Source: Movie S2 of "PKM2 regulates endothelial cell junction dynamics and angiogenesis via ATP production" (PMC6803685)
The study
The authors lower the level or activity of pyruvate kinase M2 (PKM2), which makes ATP in the last step of glycolysis, in human umbilical vein endothelial cells (HUVECs) and in mouse retinas, and test what it does in cell-cell junctions, cell migration and the sprouting of new vessels.

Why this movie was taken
It is part of the scratch assay. A confluent HUVEC monolayer transfected with siRNA against PKM2 was serum-starved for 3 h, scratched with a plastic pipette tip, washed, and given medium with 5% FBS to stimulate migration. A companion movie shows cells given control siRNA. This is a single phase-contrast view with no fluorescent marker; the cell layer starts on the left and the scratched area is on the right. One image every 20 min for 16 h. The printed clock is hh:mm according to the legend, although it is labelled "min". The scale bar printed in the frames is 50 µm (the legend says 100 µm).

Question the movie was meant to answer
How do PKM2-silenced endothelial cells at a scratch edge move over 16 h, in which directions, and how do neighbouring cells move relative to one another?

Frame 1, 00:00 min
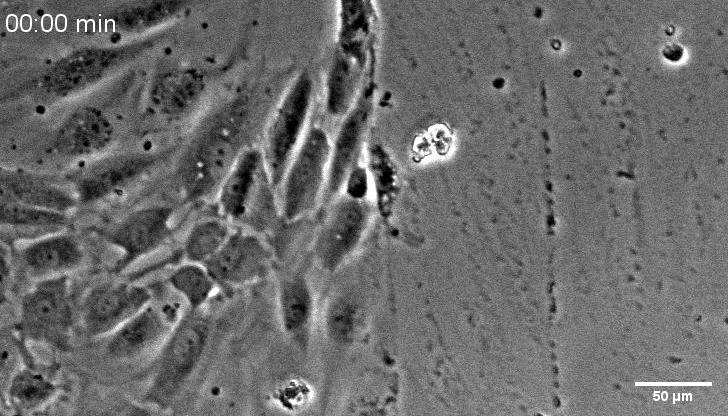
Human umbilical vein endothelial cells form a one-cell-thick sheet, held together by VE-cadherin adherens junctions tied to actin and anchored to the substrate by integrins. Scratching removes the neighbours on one side. In such sheets, edge cells normally respond by extending actin-driven lamellipodia into the free space and pulling on followers through their junctions, which must be remodelled while staying attached. Both tasks consume ATP, which endothelial cells make largely by glycolysis. Silencing PKM2 therefore asks whether losing its last step limits crawling, its direction, or the way neighbours slide past one another. A fall in whole-cell ATP cannot be assumed: in other HUVECs, PKM2 knockdown lowered lactate labelling and acidification and impaired scratch closure without a significant change in energy charge (PMC6177464).

The sheet is at its starting state, with serum newly restored. Most edge cells in the upper half are slender, closely packed and aligned roughly along the wound, and they show no broad lamellipodia facing it. Their bright phase borders suggest thick, perhaps retracted margins; the tip may have compressed them. Lower edge cells look flatter, and cells farther back range from compact polygons to widely spread. A dark, granular cell at the margin may be damaged. The gap holds no attached sheet, only streaks of probable residue along the scratch and refractile clumps, probably dead cells. One frame cannot yet show a PKM2 effect.

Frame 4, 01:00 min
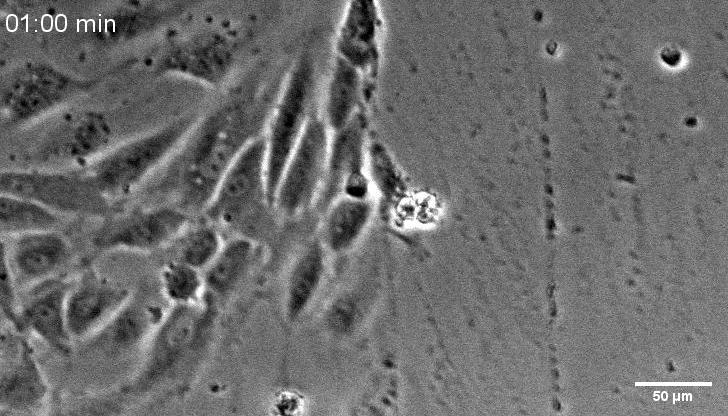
In the first hour with serum back, the PKM2-silenced sheet reorganises internally instead of advancing. Spindle-shaped edge cells stay aligned along the scratch, and their front barely moves, with no broad lamellipodium visible. Motility itself is not blocked: deep in the layer, one granular cell shifts obliquely toward the wound, leaving a concave border that suggests a retracting rear, while a granular neighbour moves away from it. Such opposed movement requires junctions to slip or part, though phase contrast cannot show whether VE-cadherin contacts break.

Many cell borders grow brighter, suggesting thicker, more contracted margins, probably through actomyosin tension. One cell behind the edge rounds up by 00:40 and stays round, from either mitotic entry or contraction before death. Near the edge, another shortens, then tapers into a spindle with a thin tail. The dark margin cell reshapes while attached, so it is probably alive; the refractile clump drifts against it and lodges there. Without the control, slow edge onset cannot be assigned to PKM2 loss.

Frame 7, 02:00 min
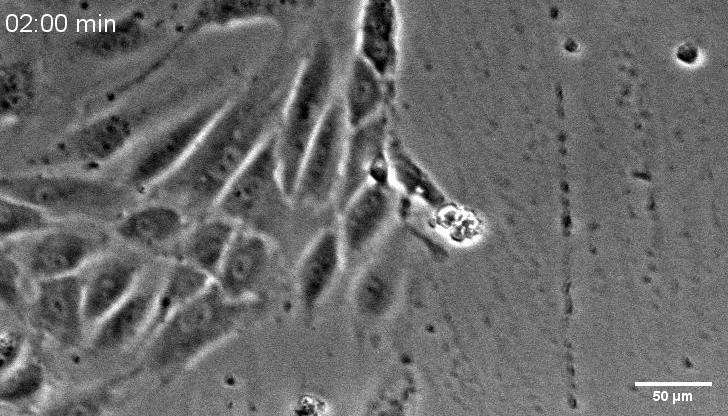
The PKM2-silenced sheet still puts its motility into internal rearrangement. Most spindle-shaped edge cells hold their position relative to the scratch marks; their apparent advance near 02:00 is mostly stage drift. Deep in the layer, the granular cell travels roughly 30 µm mainly along the wound, drawing its rear into a long thin tail while its granular neighbour keeps moving away. Their connecting strand stretches and appears to part by 01:40. Probably the front pulls faster than the rear adhesions and contacts release.

The dark margin cell is the exception: it elongates obliquely into the gap, and the attached clump moves outward with its tip, confirming that it is alive and motile. Just below, a flat edge cell shifts toward it, largely along the wound. The rounded cell respreads by 01:20 without visible daughters, favouring transient contraction over division or death. So these cells can still crawl and respread, but share no direction; whether PKM2 loss causes this needs the control.

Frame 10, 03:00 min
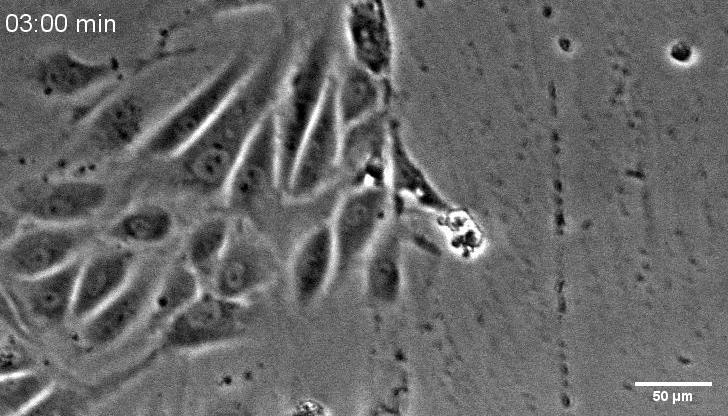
The PKM2-silenced monolayer now slides cell past cell while its upper front stays put. Behind the edge, a spindle-shaped cell travels roughly 20 µm obliquely toward the wound along its long axis, while the nucleus of the cell pressed against it shifts several micrometres the other way. Such antiparallel slippage probably needs junctions to turn over continuously, though phase contrast cannot show whether VE-cadherin contacts break and reform. Deeper still, the long-tailed cell leaves the field, while a granular cell heads away from the wound and obliquely down the layer, so the cells there disperse.

At the lower margin, the flat edge cell gathers into a compact, brighter-bordered body and moves about 15 µm toward the dark margin cell and the gap, suggesting traction or contraction. The dark cell stretches further, carrying its attached clump about 10 µm outward. This local advance still recruits no coordinated row of followers; motility persists with little common direction.

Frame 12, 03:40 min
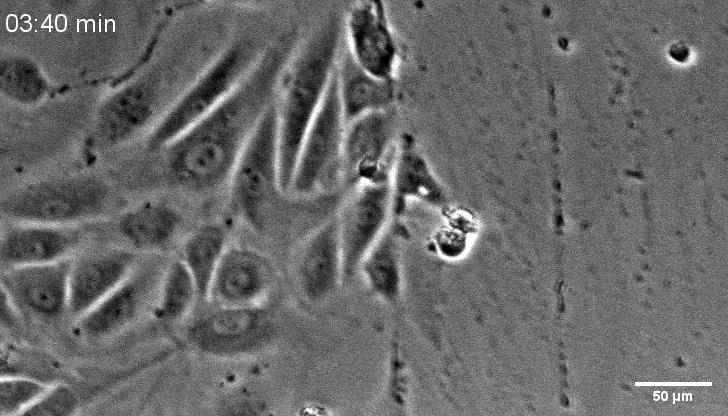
The PKM2-silenced sheet keeps spending its motility away from the wound. Deep in the layer, a granular cell crawls about 30 µm in the opposite direction and rounds up its body, leaving a long, thin beaded tail. Probably its rear adhesions and membrane tethers to the substrate or neighbours release more slowly than the front pulls.

Lower in the sheet, another cell flattens and glides roughly 15 µm obliquely toward the open area below, while the cell it separates from becomes a compact polygon with bright borders. Nearby, a dark, compact cell spreads out, so contraction and relaxation happen cell by cell rather than as a wave from the edge.

At the margin, the dark cell shortens by drawing in its rear; its tip and clump gain no ground and even slip back a few micrometres. Its outward advance has therefore paused. The spindle-shaped edge cells still hold the front without visible broad lamellipodia.

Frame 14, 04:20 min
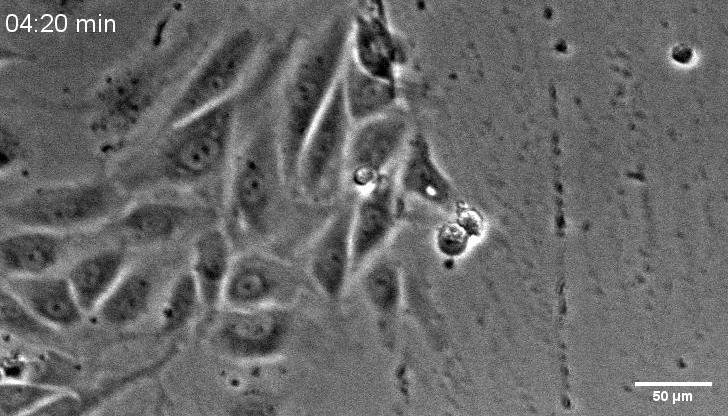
The PKM2-silenced sheet is now relaxing and flattening in places, and its lower part shows the first hint of a shared direction. Low in the layer, the flat cell noted earlier keeps gliding, about 12 µm toward the wound, while the compact neighbour above it spreads into a broader polygon and shifts the same way by a few micrometres. A third cell lengthens between its neighbours, so cells still slide past one another while staying packed.

Among the spindle-shaped edge cells, several bright borders dim and broaden, suggesting thinner margins and less contraction. The small lower edge cell also loses its bright rim and respreads, mostly along the wound. The dark margin cell widens and its body creeps outward, but its tip and clump stay put, so the front gains little.

Deep in the layer, the granular cell slips out of view, leaving beaded fragments; its tail probably snapped. A second granular cell flattens until its granules are scattered.

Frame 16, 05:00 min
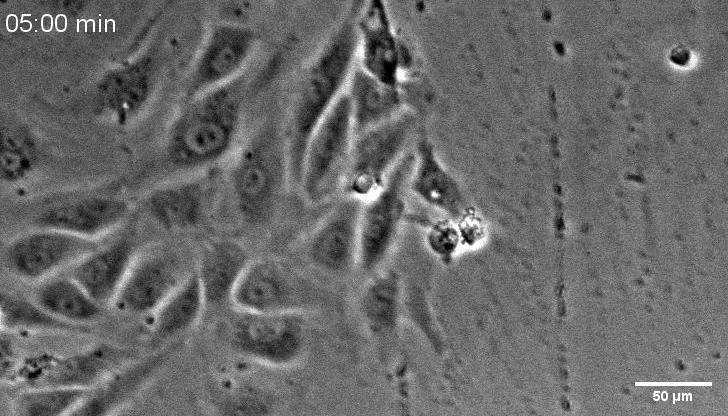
The lower part of the PKM2-silenced sheet strengthens its shared direction. The two leading flat cells each gain roughly 10 µm toward the wound, and several followers two to four cells behind shift a similar way by about 8-13 µm while the scratch marks stay fixed. The cells keep touching or nearly so, consistent with forward pull passing through junctions, although independent crawling could look the same.

The upper sheet does otherwise. The spindle-shaped cell behind the edge shortens and moves about 15 µm, mostly along the wound, and its broadening neighbour follows. A cell just below them flattens and moves obliquely toward the wound, so local shear continues. Deeper, the flattened granular cell gathers itself again, showing that spreading there was reversible.

At the margin, the dark cell's body advances several micrometres, but its attached clump makes no net outward progress. The small lower edge cell slides roughly 13 µm along the wound. Collective movement is therefore emerging behind the front, with little gap closure.

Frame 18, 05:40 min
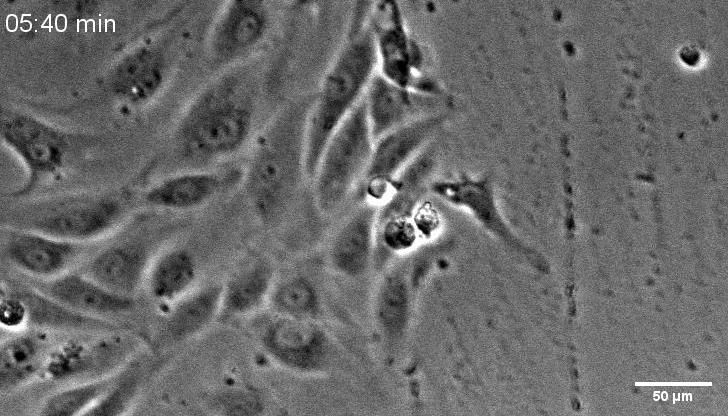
The dark margin cell breaks its pause and starts to leave the PKM2-silenced sheet in two steps. By 05:20 it thrusts a thin process roughly 60 µm obliquely into the gap; the tip then nearly stalls while the body follows, for about 25 µm in all. Its ragged rear has drawn off the edge cells but lies close to the refractile clump, so a tether between them may remain. This is probably single-cell crawling, with actin-driven extension before rear contraction.

The clump does not advance with the cell. It moves about 35 µm back onto the neighbouring edge cell, to which a strand had linked it, perhaps through tether recoil. The clump is therefore a poor marker of the dark cell's tip from here on.

Higher along the edge, the other dark cell sends a thin process outward, and spindle cells push their tips several micrometres into the gap. The small lower edge cell instead withdraws its tail. Lower followers continue about 12 µm wound-ward, so internal drift persists without a broad advancing front.

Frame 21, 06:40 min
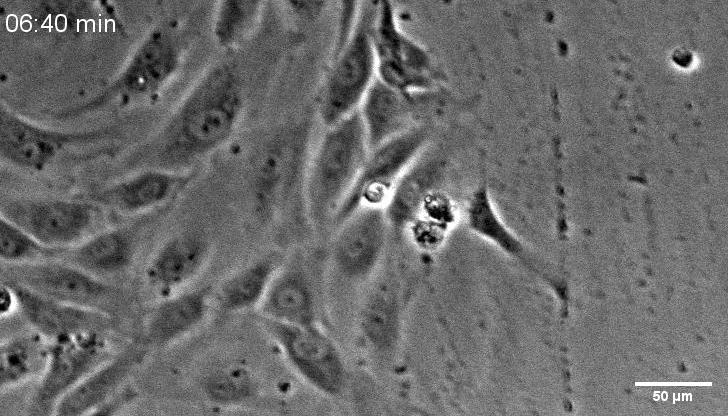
The PKM2-silenced cells again separate individual motility from sheet advance. The dark cell now crawls almost free of the sheet: its tip reaches the scratch residue line and then gains little net ground outward, while its rear keeps shortening toward it and its body gains roughly 15 µm. Its front probably anchors before actomyosin pulls in the trailing end.

The cell's rear is still tethered to the refractile clump at first. The clump moves about 10 µm outward by 06:00, joined to the rear, and then slows as that link thins and seems to part by 06:40, which probably frees the cell.

The shared drift in the lower sheet falters. Its leading flat cell lengthens and moves about 15 µm obliquely wound-ward, but the cells just behind barely move, so little pull seems to pass through junctions. Deeper, a spindle-shaped cell reverses after 06:00 and slides about 25 µm away from the wound, while a compact granular neighbour flattens. The upper dark edge cell broadens into the gap, yet the spindle-shaped edge cells add little.

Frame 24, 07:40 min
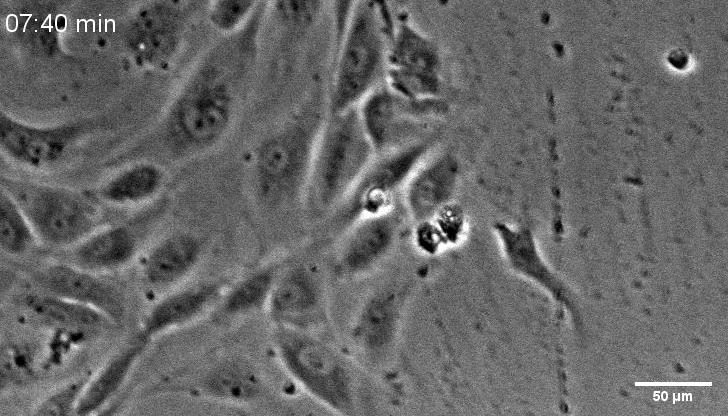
The isolated dark cell of the PKM2-silenced culture completes a rear-retraction cycle. At 07:00 it trails a thin process backward; by 07:20 this is mostly gone, and by 07:40 the blunt rear has moved roughly 25-30 µm from its starting point. The tip gains about as much, roughly 30 µm: it crosses the scratch residue line obliquely and then bends along the wound. The cell therefore lengthens at 07:00 and shortens afterwards, ending nearly as long as it began. Front extension probably came first, then rear adhesions released while actomyosin pulled the body forward. The clump stays behind, supporting separation.

At the upper edge, the small cell beneath the upper dark edge cell spreads a broad thin sheet into the gap with a dark outer rim, the clearest lamellipodium-like protrusion so far, though its nucleus hardly advances. The edge cell touching the clump instead gathers into a thicker, compact body, so neighbours still act out of step.

Lower down, spindle-shaped cells line up end to end, while the leading flat cell gains roughly 10 µm. PKM2 loss clearly leaves protrusion and contraction possible; coordination remains weak.

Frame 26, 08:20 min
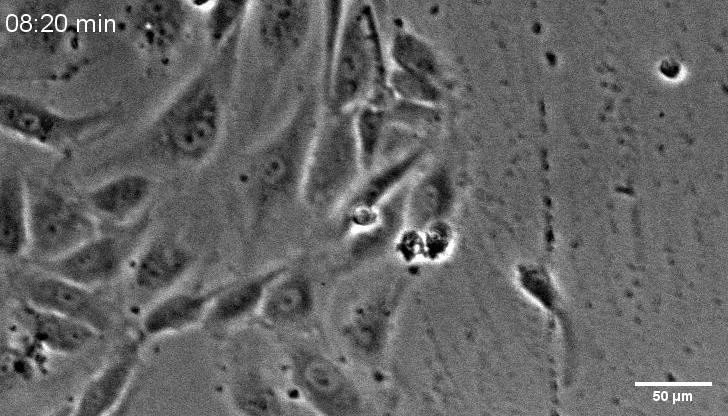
The isolated dark cell pulls in its rear a second time but turns to run along the wound. By 08:00 its blunt back carries a short retraction spike; by 08:20 the spike is gone and the rear has moved about 30 µm forward. The body follows by about 20 µm, yet the thin tip extends almost entirely along the scratch residue, so outward gain is small. Scraped substrate or residue may be guiding it.

In the PKM2-silenced sheet, the edge cell beside the clump reverses its earlier gathering: its bright border thins and a faint margin spreads toward the gap. Above, a new bright boundary crosses the upper dark edge cell, probably an overlapping neighbour or fold, since no mitotic rounding preceded it.

Low in the layer, a flat follower slides about 20 µm wound-ward while the leader gains roughly 9 µm and the spindle chain stays put. Far behind, a dark cell instead shifts about 20 µm along the wound past a stationary neighbour. Directional agreement therefore remains local.

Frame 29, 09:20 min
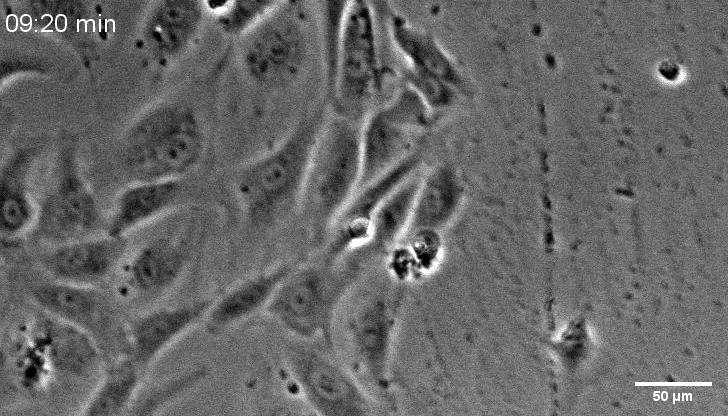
The isolated dark cell stops stretching and pulls itself together. Its thin front process, still present at 08:40, is no longer distinct by 09:00. The body has moved up toward where it lay, about 45 µm obliquely, nearly 30 µm of it outward into the gap and the rest along the wound. By 09:20 it has crossed the residue line as a compact cell with short spikes, consistent with contraction outpacing new protrusion.

At the PKM2-silenced sheet's upper edge, the dark cells elongate obliquely and their tips gain roughly 15 µm into the gap. Just below, the small cell flattens into a broad triangle, and its nucleus, nearly static before, now follows outward by about 10 µm. The lower leader narrows and barely advances.

Deep in the layer, a spindle-shaped cell crawls away from the wound, drawing out a tail of about 45 µm before leaving view; a compact cell below it slides nearly 20 µm wound-ward. Another, farther up, shifts about 20 µm along the wound. Edge protrusion is thus increasing locally, without shared direction behind it.

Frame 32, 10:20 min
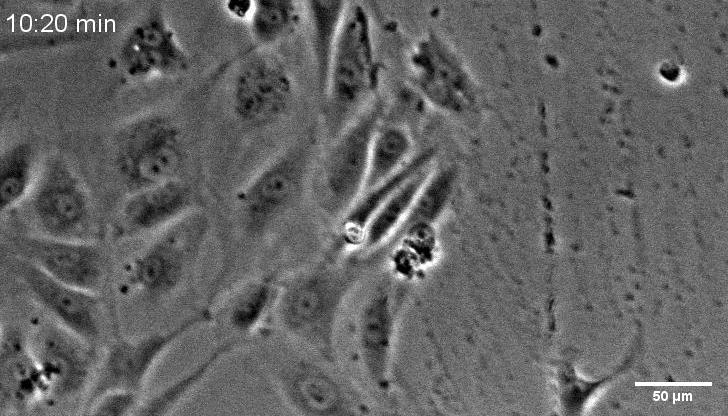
The PKM2-silenced edge gives back some of its recent spreading. The upper dark edge cell pulls in its rear by roughly 20 µm while its tip gains little, so it shortens and broadens. The small cell below it, which had flattened into a triangle, draws back into a bright-bordered teardrop, and the outermost spindle-shaped cell narrows. Contraction probably exceeds protrusion here, leaving the spindles more tightly packed and parallel.

The isolated dark cell restarts from its compact state. By 10:00 it has several competing processes; by 10:20 the one toward the sheet is mostly withdrawn and another curves farther into the gap. Its body nevertheless moves about 30 µm along the wound, suggesting unstable polarity.

In the lower spindle chain, one cell slides roughly 20 µm away from the wound, leaving a long process, while the spindle ahead compacts. The lower leader stays put, and a deep granular cell travels about 20 µm mainly along the wound. Motility persists, but local advances remain reversible.

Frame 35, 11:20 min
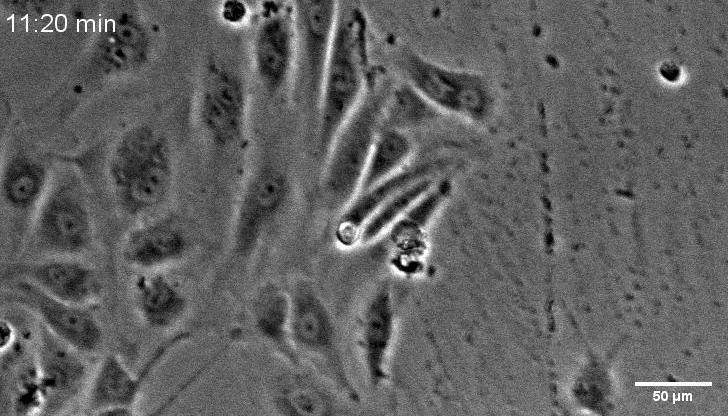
Behind the upper edge, the PKM2-silenced cells turn parallel to the wound rather than into it. A granular cell first slides away from the gap, about 25 µm in all, slowing as it lengthens; a neighbour glides roughly 20 µm along the wound, and another cell rotates almost in place. Mutual crowding or guidance probably aligns them, while the cells keep shearing past each other.

At the front, the upper dark edge cell re-extends after its contraction: it swings toward the gap, its tip gains about 10 µm, and its nucleus now sits near the leading end. The spindle beside the clump draws its tip back instead.

Lower down, the compact cell detaches from the spindle chain's long process, shifts about 15 µm wound-ward and flattens against the leader, which elongates along the wound.

The isolated cell extends two opposing processes at 10:40, then withdraws them and spreads with little travel, supporting unstable polarity.

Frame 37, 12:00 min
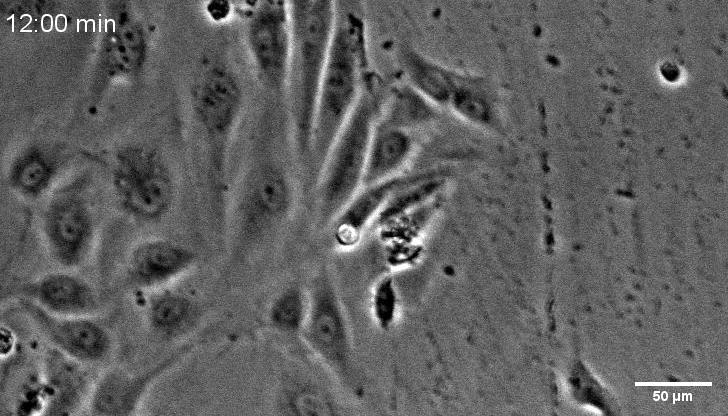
The lower PKM2-silenced sheet regains some common direction. The leader and the compact cell against it move together, each about 10 µm wound-ward, while several cells behind shift 8-15 µm obliquely wound-ward or along the wound. One of these pulls out from under the dark granules that sat on it and flattens, and the cell with a long process spreads a broad extension toward the wound. Contacts may transmit pull, but parallel crawling could look the same.

The edge stays out of step. Below the clump, the dark spindle-shaped cell contracts from roughly 65 to 35 µm, mainly by drawing in its lower end by 11:40. By 12:00 a faint thin sheet lies on its gap side, possibly a new lamellipodium, though its source is unclear. The upper dark edge cell gains only several micrometres.

The isolated cell compacts, then becomes bipolar with little travel: it has regained an axis, but not yet persistent migration.

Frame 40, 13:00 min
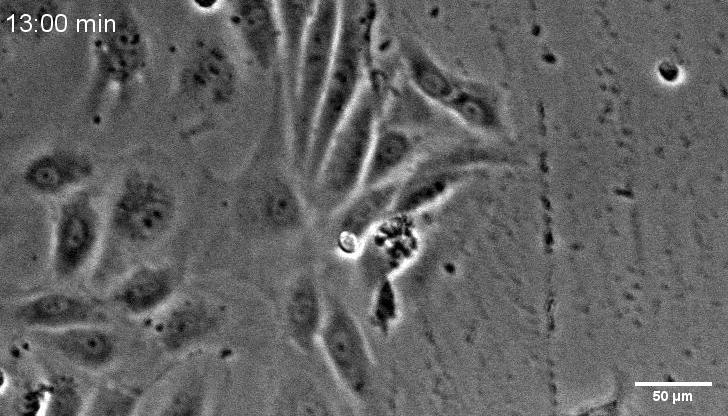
The lower part of the PKM2-silenced sheet keeps its small coordinated advance: the leader glides steadily about 15 µm obliquely wound-ward and along the wound, and the compact cell against it follows by roughly 10 µm. Farther back there is no agreement. One cell slides nearly 20 µm along the wound and slightly backward, its neighbour moves about 10 µm wound-ward, and others mainly lengthen or narrow with brighter borders.

Behind the upper spindles, the granular cell retreats from the gap by about 15 µm, drawing out and losing its tail by 12:40. The fragments left behind suggest that rear adhesions outlasted the membrane. The large flat cell beside it thins further.

At the edge above the clump, a thin curved process reaches about 25 µm farther into the gap, nearly to the residue line, with no nucleus clearly following. The upper dark pair now shows two nucleus-like profiles, favouring overlapping cells, though a binucleate cell is possible. The isolated cell crawls almost out of view along the wound, so its polarity held this time.

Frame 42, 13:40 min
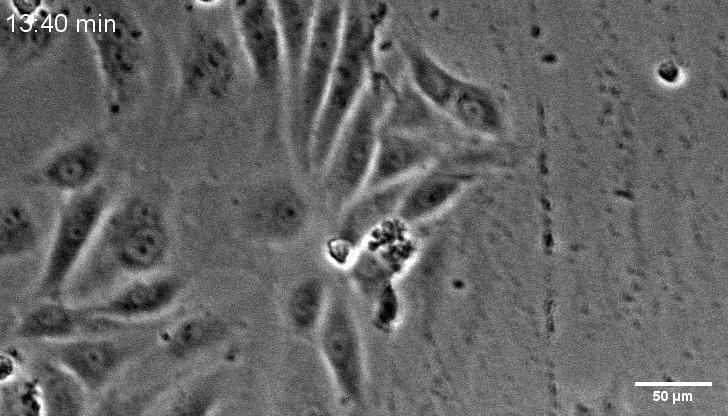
The PKM2-silenced cells keep sliding and reshaping independently while the front stalls. Deep in the layer, one oval cell stretches from about 50 to 80 µm along the wound with its nucleus almost in place, probably because its ends crawl apart. Beside it, the granular cell's nucleus glides steadily about 15 µm along the wound, and the cell above moves a similar distance wound-ward. Below, one cell retreats obliquely by about 8 µm while another narrows into a spindle. A granular cell also enters from the rear, so motility far from the edge remains high.

The lower pair falls out of step: the compact cell shortens and rounds, while the leader turns parallel to the wound with little outward gain. The curved edge process fades and broadens near the residue line without advancing, consistent with flattening. The dark cell below it thickens, and the upper pair's leading nucleus gains no more than about 5 µm. The isolated cell's body has crawled out of view along the wound, but the tips of two of its processes still reach into the field.

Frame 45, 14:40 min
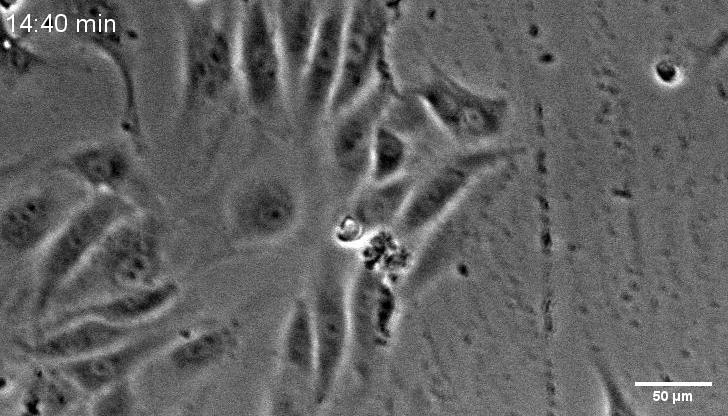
The PKM2-silenced cells now slide hardest along the wound, and in opposite directions. The lower compact cell stretches into a spindle and travels about 25 µm along the edge, while the leader it lies against moves about 12 µm the other way. The cell beneath the clump also lengthens beside them. Closely apposed cells therefore still slip readily, perhaps through rapid junction turnover or weak adhesion.

At the front, the dark cell above the clump elongates toward the curved process, whose tip still stops short of the residue line; a faint thin margin becomes clearer on its gap side. The upper dark pair draws in its rear, mainly after 14:20, without outward gain.

Deep in the layer, one cell moves about 20 µm wound-ward, while a granular cell withdraws and leaves a long tail, probably held by slow rear release. The isolated cell's process tips still show at the margin of the field at 14:00, and by 14:20 a longer pointed process re-enters the gap from the same place, so it is probably the same cell re-extending rather than a new migrant.

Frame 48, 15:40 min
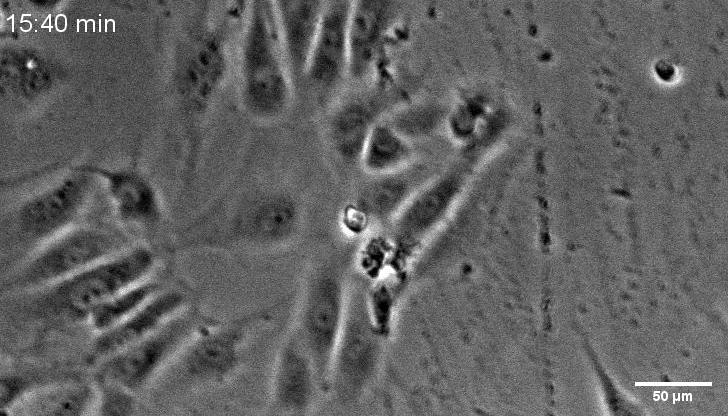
Deep in the PKM2-silenced sheet, neighbours slide past each other and pack into a parallel, oblique array. The long spindle gathers in its tail, shortening from about 85 to 40 µm by 15:20, while the spindle beneath it glides roughly 30 µm wound-ward. The granular nucleus on its other side slips about 30 µm the opposite way as that cell narrows. Side-by-side crowding and contraction probably align them. Above, a dark cell travels about 25 µm obliquely wound-ward and along the wound, leaving a thin tail.

The lower pair keeps moving in opposite directions along the wound. At the front, the upper dark pair's leading cell contracts from 15:00 into an irregular dark body, perhaps blebbing; division or early death remains possible. The curved process gains nothing. The isolated migrant extends a tip about 20 µm by 15:00, mainly along the wound, then stalls. After almost 16 h, motility remains high, yet the front has advanced unevenly: cells in the upper half stand up to about 80 µm beyond the starting edge, while the lower edge has hardly moved. Attributing that to PKM2 loss still needs the control.

